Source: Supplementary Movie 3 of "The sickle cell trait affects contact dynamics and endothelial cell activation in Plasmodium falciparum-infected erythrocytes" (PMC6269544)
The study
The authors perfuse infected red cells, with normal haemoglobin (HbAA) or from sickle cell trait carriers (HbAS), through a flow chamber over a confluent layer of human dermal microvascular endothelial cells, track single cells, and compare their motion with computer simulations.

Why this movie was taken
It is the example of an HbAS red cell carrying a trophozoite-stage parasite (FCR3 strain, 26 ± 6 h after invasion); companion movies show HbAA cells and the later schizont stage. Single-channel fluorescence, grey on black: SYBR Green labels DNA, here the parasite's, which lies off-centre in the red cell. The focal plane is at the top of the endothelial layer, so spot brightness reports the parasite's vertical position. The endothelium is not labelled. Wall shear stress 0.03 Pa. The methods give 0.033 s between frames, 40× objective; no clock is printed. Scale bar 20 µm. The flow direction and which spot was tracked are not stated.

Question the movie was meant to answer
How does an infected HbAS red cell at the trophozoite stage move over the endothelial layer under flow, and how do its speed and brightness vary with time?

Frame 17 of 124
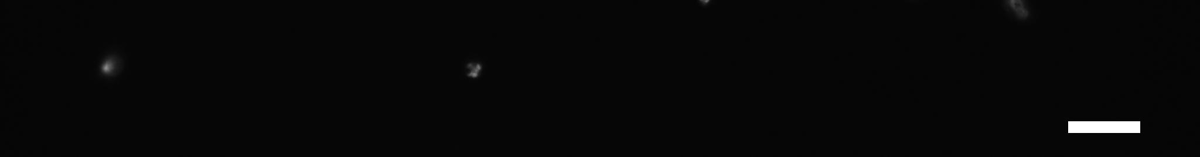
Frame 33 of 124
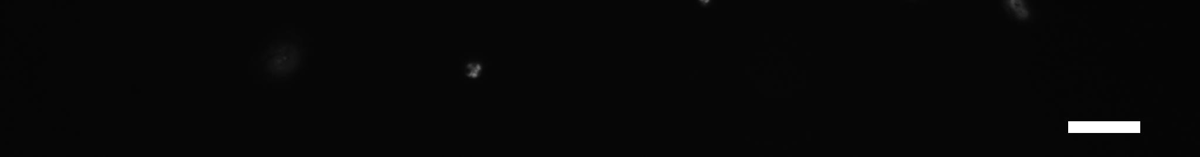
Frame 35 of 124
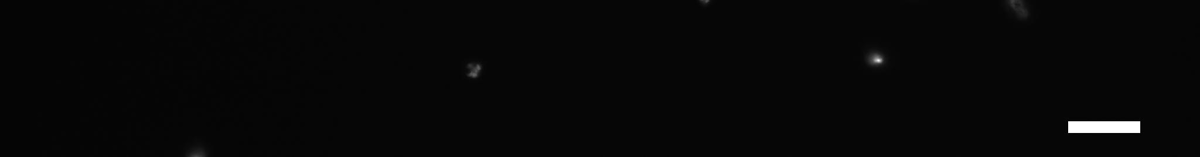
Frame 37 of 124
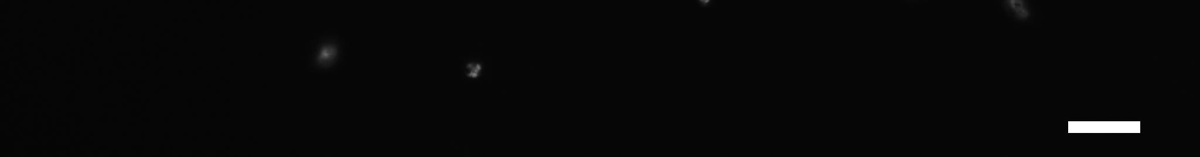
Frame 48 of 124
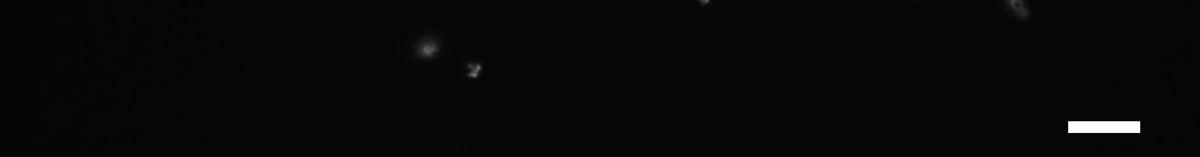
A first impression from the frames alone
The tracked cell enters in the arrested cell's lane, veers about 8 µm aside long before reaching it, then drifts partly back. Seen: at frame 8 the moving parasite is almost exactly upstream of the arrested one (less than about 1 µm off its lane). It then drifts sideways steadily, by about 2 µm at frame 17, 3 µm at 33, 6 µm at 43 and 8 µm at 53 as it passes. Afterwards it comes back by about 2 µm by frame 64 and about 4 to 5 µm by frame 107. The notes recorded only the last 2 µm shift at the pass. The drift begins about 130 µm upstream, and flow disturbance from one bound red cell should die out within a few cell diameters. Inference: the path may be guided by the relief of the endothelium (nuclear bulges and junction valleys), by sideways lift on a tilted, tumbling disc, or by a larger unlabelled obstacle. If relief steers cells, it would also influence which endothelial cells they touch and where they arrest. A tilted flow axis would not explain the partial return.

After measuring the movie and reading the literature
A flipping malaria-infected red cell wanders sideways
In one of one such events, an infected red cell flipping along a layer of vessel-lining cells swung about 9 µm sideways and partly back; the swing is real and larger than in the four other tracked cells, and it mostly begins too far upstream for the bound cell it passes to be the likely cause, but these movies cannot tell what the cause is.

What could not be tested comes first. No movie shows the endothelium under this fluorescent cell, there is no flat-surface or bead control, and no second cell follows its lane. The cause is untested.

The sideways excursion is real, in one cell. With misplaced frames removed, it enters 0.7 µm from the arrested parasite's lane, is 3.3 µm to the other side at frame 33, 6.3 at frame 43, 8.3 at frame 53, and returns to 3.4 by frame 107. Noise is below 0.1 µm and the arrested cell stays put. The path is stepped rather than steady: nearly flat before 50 µm, steep from 75 to 112 µm. At equal rotation phase the steps are 4.5 µm out, then 0.7, 2.8 and 1.2 µm, so parasite wobble does not explain it. The return by frame 64 is mostly within one flip.

Four of four other tracked adhering cells also wander, by 2.8-4.6 µm, but none by 8 µm. This cell's two largest steps exceed all 18 steps in the others (maximum 2.2 µm). Ordinary wander is therefore the simplest account, but does not fully cover the size. Sideways motion is clearly greater in the out-of-focus phase in three of five cells, weakly in one, not in Movie 11.

The arrested cell is unlikely to cause the long drift, which steepens about 55 µm upstream. The parasites pass 7.85 µm apart, so a brush is likely, but the local bend, 0.77 µm, is unremarkable and the arrested cell is not nudged. In Movie 11 one cell turns away from both arrested cells it passes, by 1.5 and 2.3 µm; control positions are autocorrelated, so those fractions are not independent tests. Movie 5 shows outlines touching.

Relief remains possible. A roughly fixed streak appears in the parasite's defocused light just before the steep drift, but its nature is unknown and the one similar streak in Movie 11 was passed the other way.

The source paper analyses speed and brightness (Figs 1, 2, Supplementary Fig. 5). Its simulated footprints plot y, but are described as widening and narrowing. PMC7066226 plots trajectories without, in the passages read, analysing sideways deviation.

I commit to: observation confirmed; tumbling wander plus a near pass 0.45; relief 0.25; the rest divided. Decisive test: phase contrast of the same field with successive cells in one lane, and a flat receptor-coated floor.

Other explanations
Endothelial relief or an unlabelled obstacle (about 0.25). For: a streak roughly fixed in the chamber at x=62-73 µm, seen in the passing parasite's defocused light in frames 28-32, just before the steep drift at 75 µm; the unusually large step. Against: 1 of 1 comparable streaks in Movie 11 was passed with motion the opposite way, though arrested cells confound that; identity and height unknown; static map unreadable.
A sideways adhesion difference or cell-to-cell difference in shape or knobs (about 0.12): untested; nothing for or against.
Long-range effect of the arrested cell (about 0.05): steep drift starts about 55 µm, first shift about 120 µm, upstream.
Parasite wobble in a straight-moving cell (about 0.05): cannot give the 4.5 µm same-phase step, unless the flip axis itself turned.
Flow tilt, stage drift (about 0.05): tilt 0.3 degrees, return seen, arrested cell fixed. 
Frame-order artefact (about 0.01): excluded frames listed.
HbAS wandering more than HbAA: rms 2.0 and 1.0 against 0.5 and 0.7 µm, n=2 v 2, and only the HbAS trophozoites passed near arrested cells; the HbAS schizont was 0.6. No claim made.

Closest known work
Nearest opened: PMC7066226 (passages): infected red cells flipping and rolling on CHO cells bearing CD36, with whole trajectories plotted; the passages read analyse distance travelled, number and speed, not sideways deviation. Left as new: only the measured size of sideways wander in five cells.
PMC6269544 (source, opened): same cell, speed and brightness only.
PMC3281875 (passages): flow near bound leukocytes and tumour cells depends on neighbours' relative position; different cells, no sideways track.
PMC3110418 (search abstract only): rolling cells moved sideways by asymmetric receptor patterns.
PMC6630740 (search abstract only): simulated red cells displaced by pillars.

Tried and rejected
Same-phase comparison to remove wobble: 4.5 µm step remains. Detrended windows: main 6.5 µm over 100 µm, others 2.4-4.6 (fast cell 0.6). Nudging of arrested cells: none detected. Map of fixed structures: patchy, no readable relief. In-focus against out-of-focus sideways motion: supports tumbling clearly in 3 of 5 only. My earlier reading that y is flat in bright phases does not hold generally: much of the main cell's steep drift occurs while it brightens (frames 36-43). My earlier reading of Fig. 7a as clear lateral meander is withdrawn. Literature searches for relief-guided paths and deflection by bound cells found nothing closer.

